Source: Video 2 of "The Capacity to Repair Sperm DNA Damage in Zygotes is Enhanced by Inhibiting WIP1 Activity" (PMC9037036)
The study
The authors expose mature mouse sperm to hydrogen peroxide (0, 25, 50 or 100 µM for 1 h at 37°C) as an oxidative stress, examine the sperm, then inject sperm heads into mouse oocytes and follow the embryos with or without an inhibitor of the phosphatase WIP1.

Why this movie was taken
It belongs to the sperm part of the study, before any injection. Sperm came from the cauda epididymis of eight-week-old B6D2F1 males and swam out for 15 min in M2 medium with 0.4% BSA. Movies S1 and S2 are cited together for untreated and peroxide-treated sperm; this one is probably the treated sample, but the file has no caption or label, so the treatment and dose are not certain. Single panel, greyscale transmitted-light view of many sperm, with no fluorescent marker mentioned; black side bars are not part of the image. Frame interval, real duration and scale are not given.

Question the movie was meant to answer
How do the sperm in this sample move, and how are they arranged relative to one another?

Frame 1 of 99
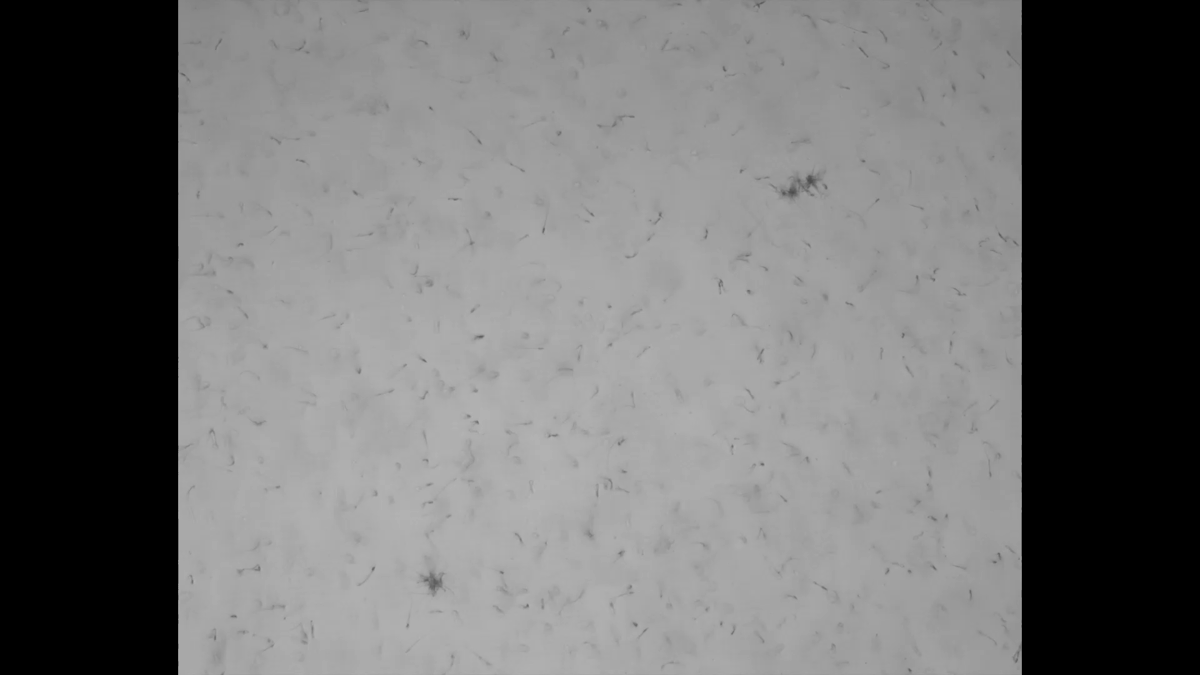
These are mature mouse sperm released from the cauda epididymis, each with a hook-shaped head carrying tightly protamine-packed DNA, a midpiece wrapped in mitochondria, and a long flagellum. Dynein motors, burning ATP, slide the axoneme's microtubules to bend the flagellum and drive the cell forward. From other work, cauda sperm start swimming when released into medium, and albumin helps draw cholesterol from their membranes as they begin capacitation. Peroxide can cross the membrane, oxidise lipids and thiol groups, lower ATP and damage DNA; sperm have little cytoplasm for antioxidant defence and essentially no transcription to replace what is lost. The movie therefore asks whether the cells still swim and whether they stay apart, though motility alone does not report DNA integrity.

At this moment most sperm are single and spread through the fluid at many depths, so some are sharp and others blurred. They point in all directions, with no shared alignment, and many tails look straight or gently curved. Two groups stand out: a compact rosette with processes, probably tails, radiating from a dense centre, and a larger elongated clump. Sticky head surfaces could hold them together, but neither this nor a peroxide effect can be established here. One still frame cannot show who is swimming.

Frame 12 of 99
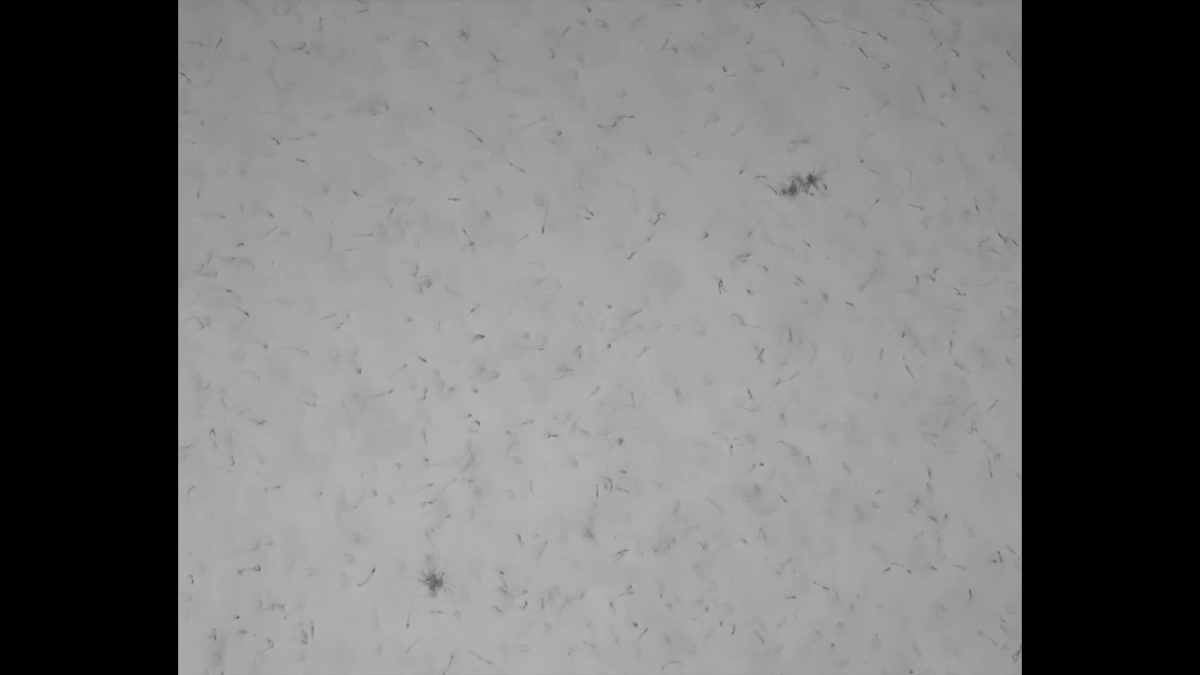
Most of these sperm are not swimming. Sharp and blurred cells alike keep their places and tail curves across the interval, and no appreciable current carries them. In the study's companion movie of the same number of frames, cells beat and swim from one image to the next. If both were recorded at the same rate, this stillness is not just an effect of fast sampling, although neither movie states its interval.

A minority are active. An isolated cell near the elongated clump folds from a curved rod to a compact shape early in the interval and stays compact, and a cell lying just beside the clump flexes in place. Some axonemes therefore probably still have working dynein and ATP, but their bending gives no forward progress.

Failed ATP supply, oxidised axonemal proteins or leaky membranes after peroxide could each silence a flagellum, and heads stuck to the dish would make live cells pivot. Sticking to one surface is less likely to explain everything, because still cells appear at different depths. Untreated samples also contain immotile sperm, so the cause remains open.

Both clumps keep their position and outline, with no cell clearly joining or leaving, and their tails are not visibly towing them, so these are probably passive aggregates rather than cooperative swimming groups.

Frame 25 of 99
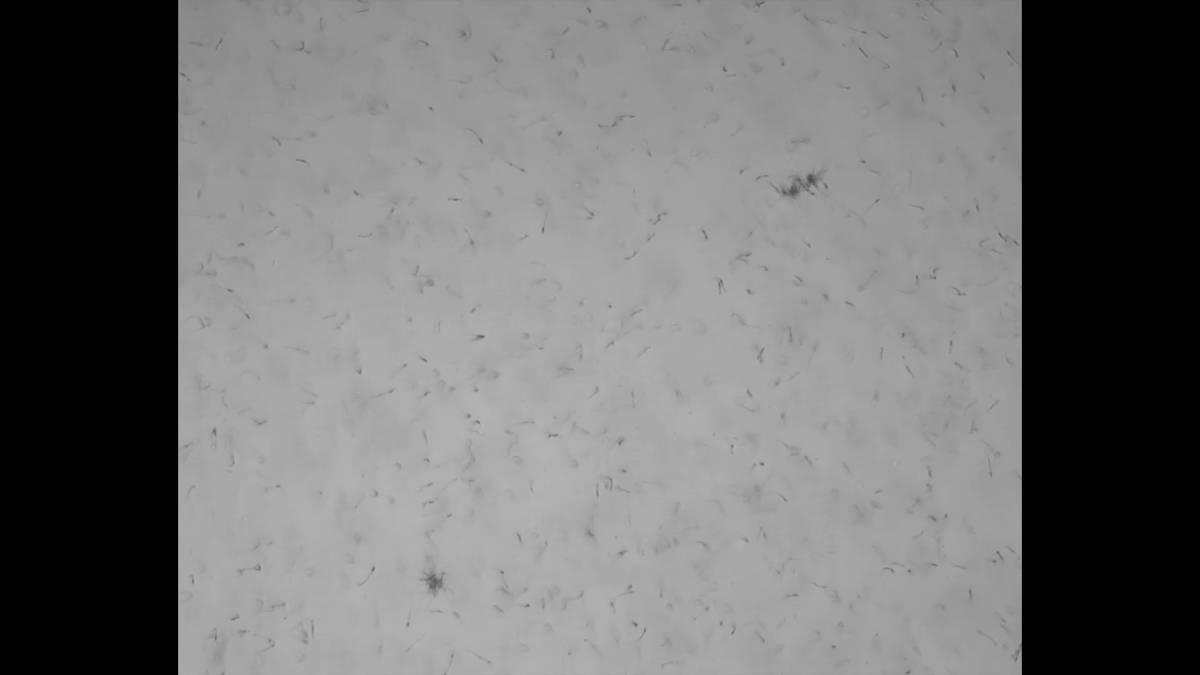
Most sperm remain immotile, and this now looks like a lasting state rather than a pause between beats: nearly all in-focus cells keep the shape and place they had at the start, at several depths. In the companion movie, by contrast, well over half of the cell profiles are no longer recognisable where they were after the same number of frames. If the frame rates match, these cells are failing to swim rather than being caught between strokes.

The active minority bend smoothly on the spot. The isolated cell near the elongated clump, compact at first, opens steadily back into a rod, and a cell near the centre goes from a dot to a straight rod in the same interval. A fold that reverses this smoothly is hard to get from settling, so slow flagellar bending in tethered cells is likely, though rolling about the long axis could change the apparent length in the same way. The remaining movers probably have too little ATP or too poorly coordinated dynein activity to produce a propulsive wave. Peroxide injury would fit, but the movie cannot identify it.

Both clumps persist without clear growth, dispersal or travel, and the processes at the rosette's edge show no active beating.

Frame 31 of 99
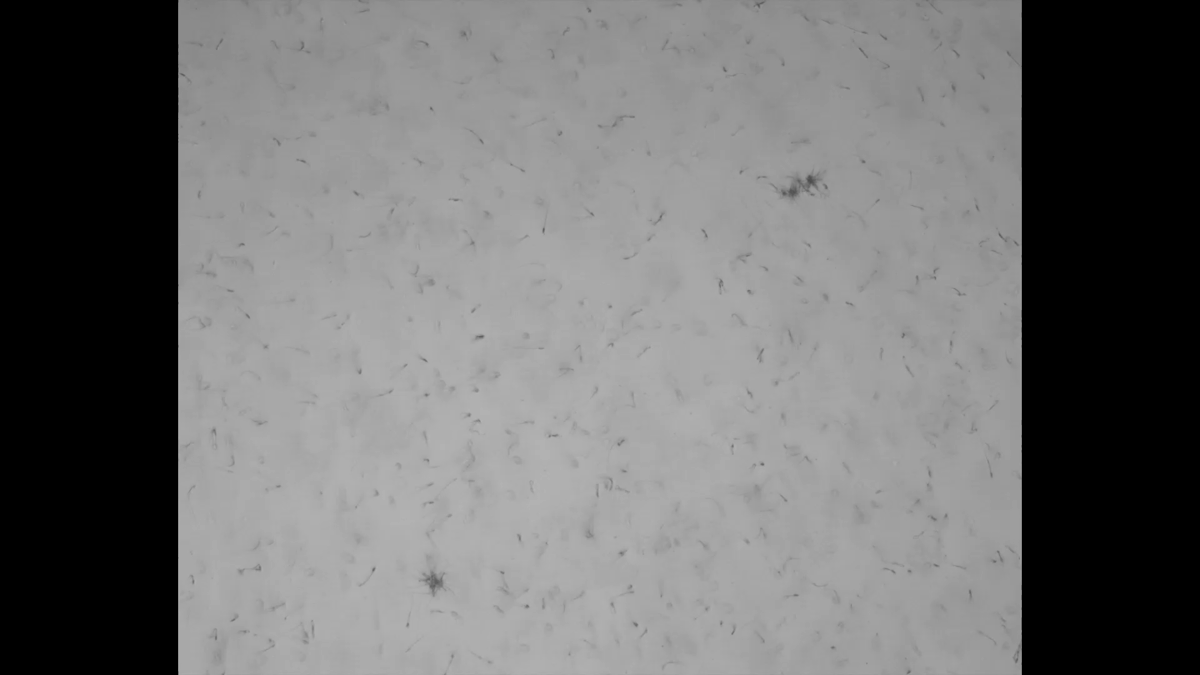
Most of these sperm stay immotile, with heads and flagellar curves holding their places from frame to frame, even around the elongated clump. A few isolated cells still bend where they lie. The cell near the centre that had straightened into a rod now folds into a short, tight hook, while the isolated cell near the elongated clump is still extended and only starts to curve at the end. Neither leaves its spot and no new cell arrives, so the movement is bending or rolling of single flagella. Residual dynein activity in a small minority remains the likeliest reading.

The elongated clump appears to have at least two dense centres with short processes splaying outward, which suggests smaller rosettes joined together, probably by their heads. Neither it nor the separate rosette gains or loses a recognisable cell. With so little swimming, new collisions should be rare, so the clumps probably formed earlier, while cells were moving or during handling. The companion movie, full of vigorous swimmers, contains more clumps than this one, so clumping is not a sign of immotility in itself.

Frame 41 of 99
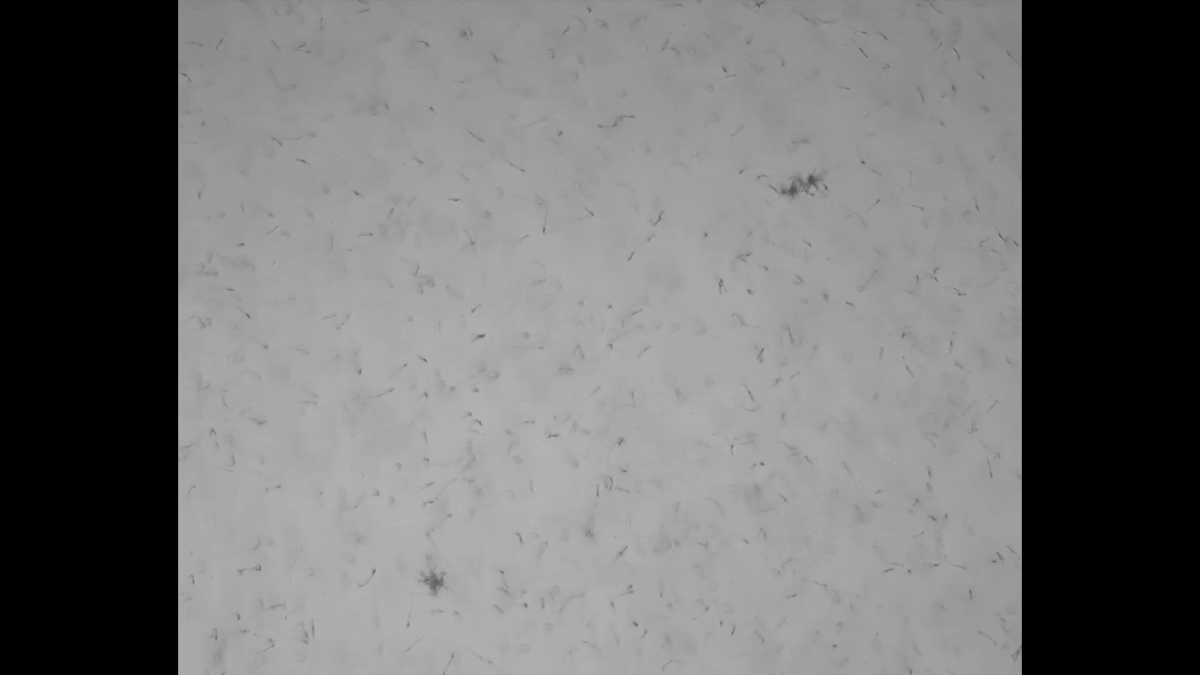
The sperm population remains almost entirely immotile, and its few active cells still turn or flex in place without travelling. The isolated cell near the elongated clump folds from a rod to a compact dot over most of the interval, the second time it has done so: it was compact before it last opened. Repeated opening and folding at one spot points to slow flagellar bending, or rolling, of a tethered cell rather than to settling.

Other active cells follow their own course. The cell at the end of a short chain near the centre swings from a long, shallow curve to a steeper, shorter rod, while the central cell that had hooked stays hooked throughout. Since their neighbours hold still, each movement probably comes from that cell's own dynein-driven bending.

Neither clump loosens, travels or recruits a recognisable neighbour, although single sperm lie close by. Proximity alone is therefore not enlarging them now, consistent with clumps that formed earlier.

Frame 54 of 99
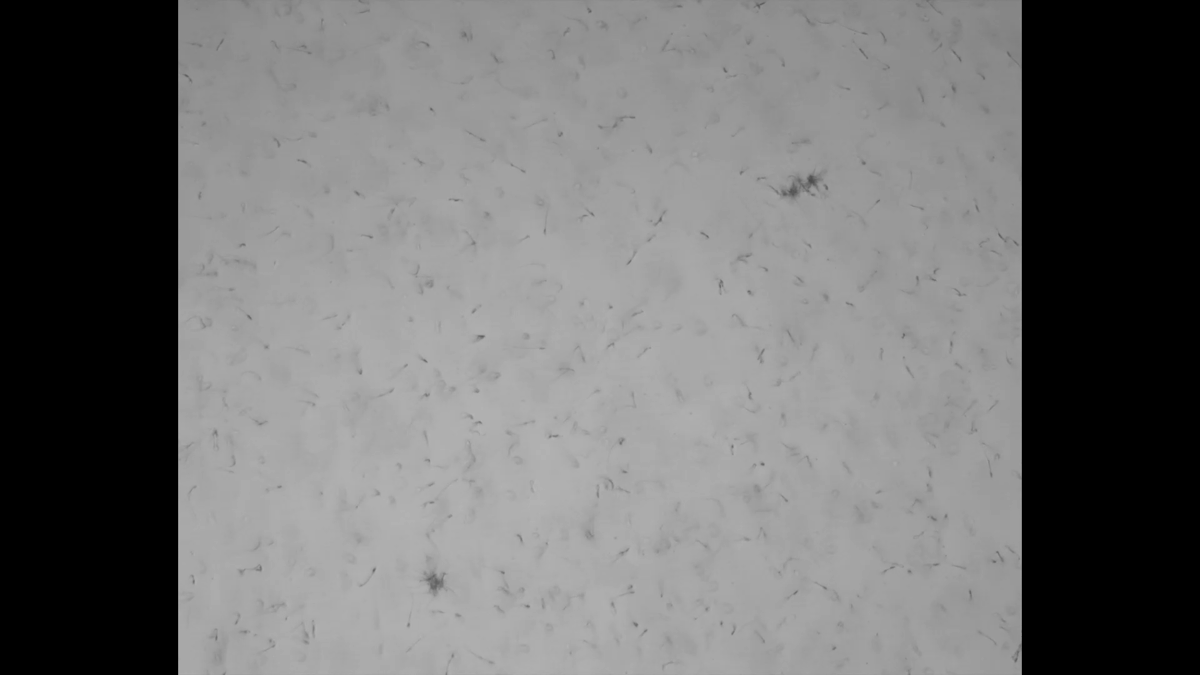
Most of these sperm remain immotile, and the few active ones still move without going anywhere. The most informative is the isolated cell near the elongated clump: compact at first, it lengthens steadily back into a rod by the end, about 28 frames after it was last fully extended. A second cell near the centre opens from a hook to a short rod over the same frames, also repeating what it did about 28 frames before, and the chain cell near the centre straightens out. So in at least two cells the bending recurs, which passive settling would not produce. A slow beat in a tethered cell, or slow active rolling, is now more likely than an isolated twitch.

Other work recorded beats of roughly 4 to 9 Hz in mouse sperm, depending on the medium and state (PMC4354980). The frequency here is unknown, but these shape changes take many frames, whereas in the companion movie flagella change shape from one image to the next, so at equal frame rates this beat is much slower. Low ATP or impaired dynein coordination would fit, but neither is measured here.

Both clumps stay put, with no recognisable cell joining or leaving.

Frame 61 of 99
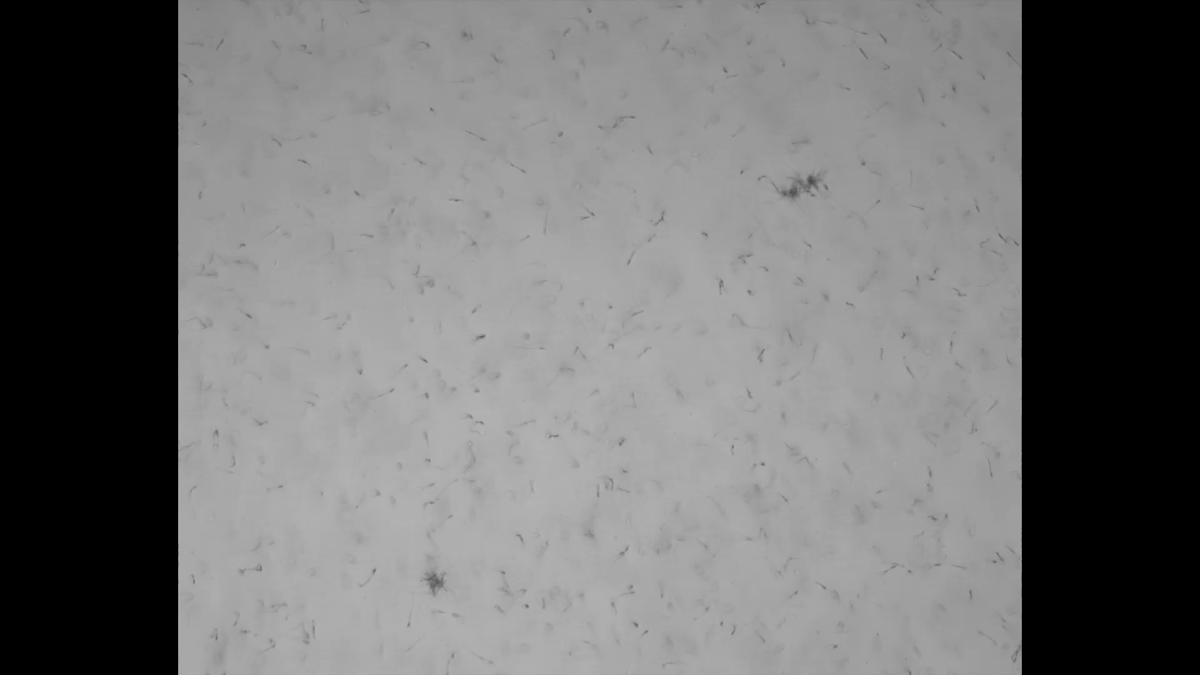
Nearly all of these sperm remain immotile, and the small residue of movement is again bending on the spot rather than travel. The isolated cell near the elongated clump stays extended through most of the interval, then shortens and hooks at the end. The central cell that had opened into a rod folds earlier into a compact hook and holds that shape. Both are repeating folds they made before.

These two cells have now opened and folded at nearly the same times, which raises the possibility of a shared driver such as vibration or flow. Their neighbours do not shift at all, however, and other active cells differ in timing: one in the lower part of the field repeats its bend about every 19 frames, against about 27 for the cell near the clump. Separate slow beats in individual cells fit better. If so, a few axonemes can still cycle, but without the sustained travelling wave needed for propulsion, or against an attachment too strong to break.

Both clumps keep their outlines and gain or lose no recognisable cell, so their attachments outlast this residual movement nearby.

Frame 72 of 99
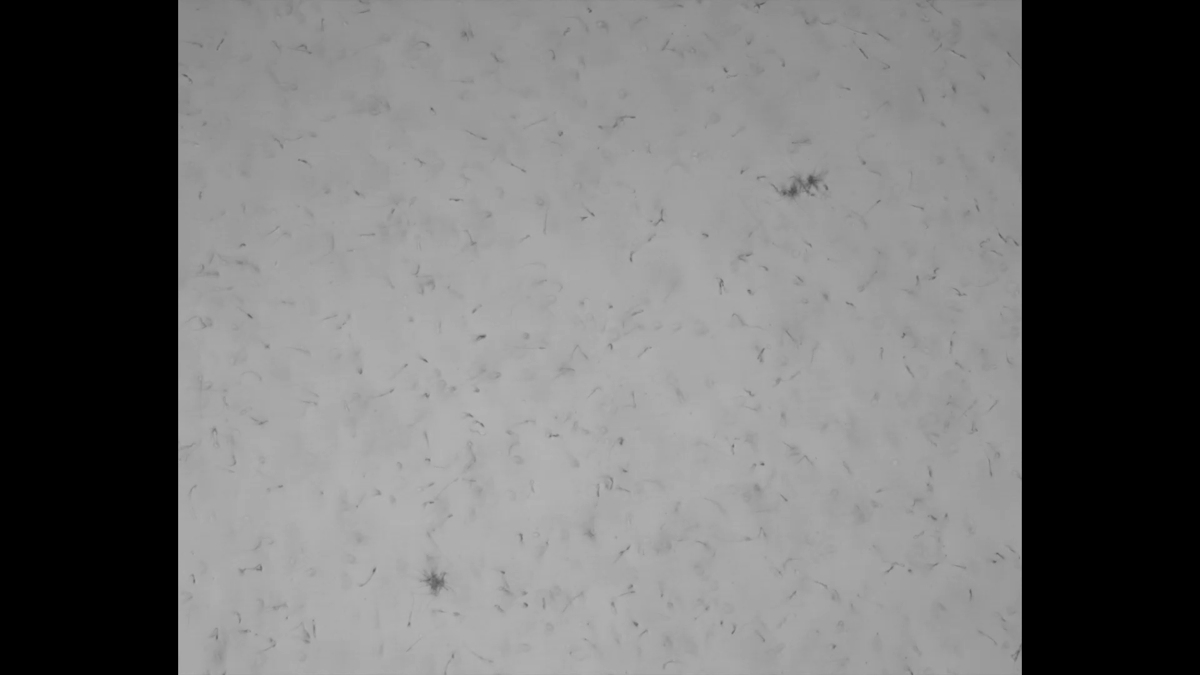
Nearly all of these sperm remain immotile, keeping their positions and tail curves, and the few active ones still change pose without gaining ground. Near the centre, the lowest cell of a short chain goes from a straight rod to a curved shape at the same spot, and swivels slowly about its attached end. Toward the edge of the field, below the elongated clump, another cell changes its bend. The isolated cell near the clump becomes compact about midway and then begins to reopen, one more turn of the same back-and-forth.

Neighbours do not shift with them, so individual flagellar bending or rolling around an attachment remains likelier than fluid flow. The same cells keep supplying the movement, which suggests a small subset with slow, recurring activity rather than scattered single strokes. Slow swivelling also fits a live tether: in human sperm held by the head, an asymmetric beat turns the cell around its attachment (PMC5680276). Oxidised axonemal proteins or low ATP could slow the beat, but neither is measured.

Both clumps stay in place and recruit no recognisable cell. Their processes keep the same arrangement, so their tails are not visibly beating.

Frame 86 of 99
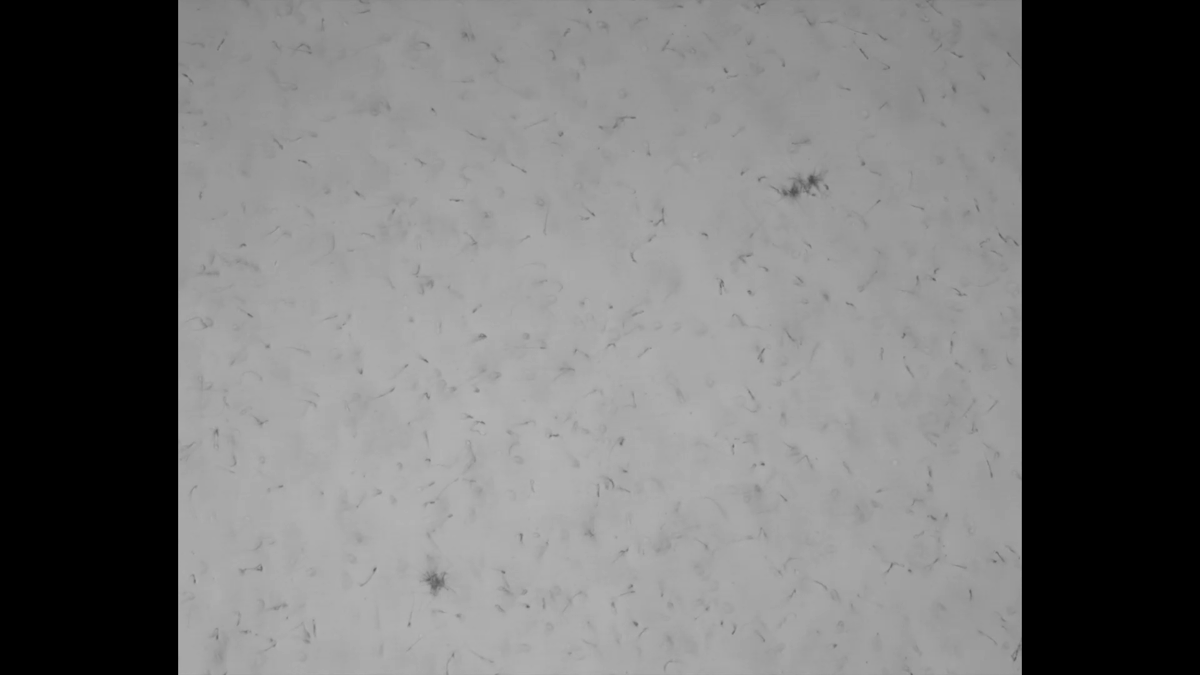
Nearly all of these sperm remain immotile, and the active few again change pose without leaving their spots. The isolated cell near the elongated clump opens into a rod just after midway and is shortening again by the end, its next turn of opening and folding. Near the centre, a tightly hooked cell unfolds into a wider arch, and beside it a flagellum bent into an inverted V spreads its limbs before one limb shortens from view while the other stays in place. The lowest cell of the central chain keeps its curve and goes on swivelling.

These changes are gradual and run in different senses among neighbours that stay still, which again points to single cells bending or rolling rather than to a current or a shift of focus. Because several of them repeat earlier poses, dynein is probably still cycling in these cells, too slowly or too weakly for a propulsive wave, or against an attachment. Low ATP or damaged axonemal proteins would fit, as would tethering alone; peroxide remains unproven.

Both clumps keep their cells, positions and the arrangement of their processes.

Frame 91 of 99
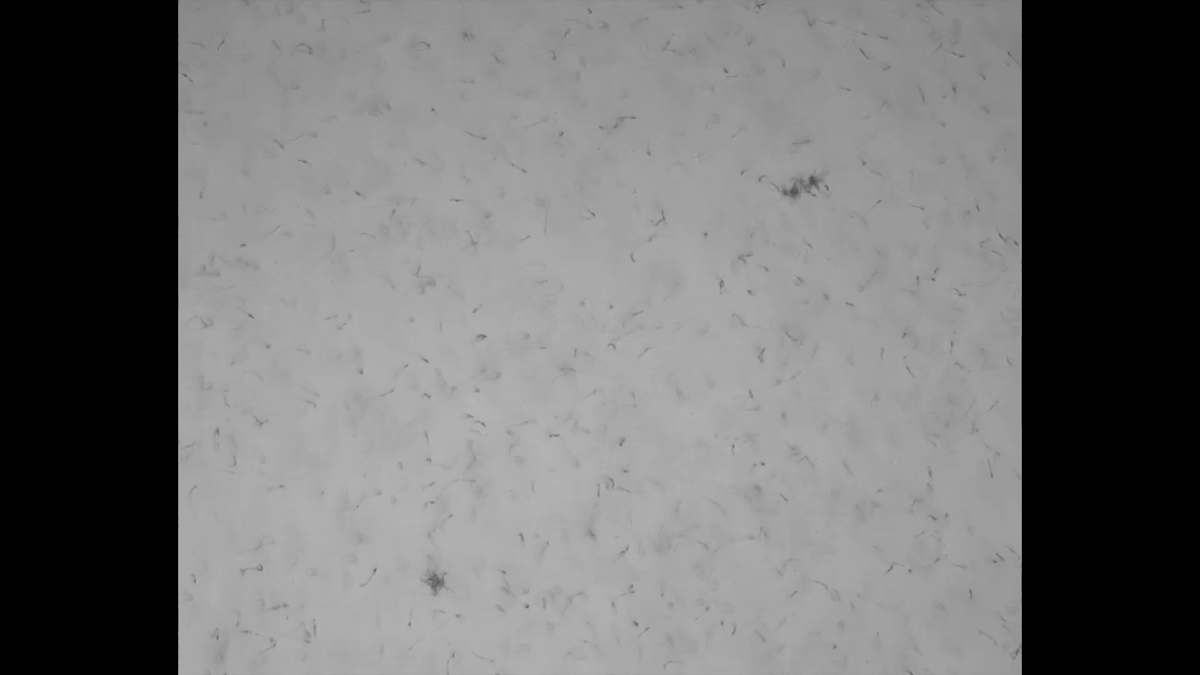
Nearly all of these sperm remain immotile, and the interval adds only a few changes of pose. The isolated cell near the elongated clump holds a short rod shape at first, then shortens to a compact dot around midway and stays that way at the same spot, end-on to our view or tightly folded. This is the same cell that has folded and reopened before, and it has become compact about every 27 frames. So regular a return is hard to explain by settling or random rocking and favours a slow, recurring bend or roll in a tethered cell. The cell just beside the clump is also tightly hooked at this point. Still neighbours do not shift, so no current explains it.

Some tails and faint cells look less distinct, but with the whole image slightly softer this is not evidence of bending. If dynein is still working in the folding cell, it is not producing a sustained, propulsive wave.

Both clumps keep their positions and outlines, and no recognisable cell joins or leaves.

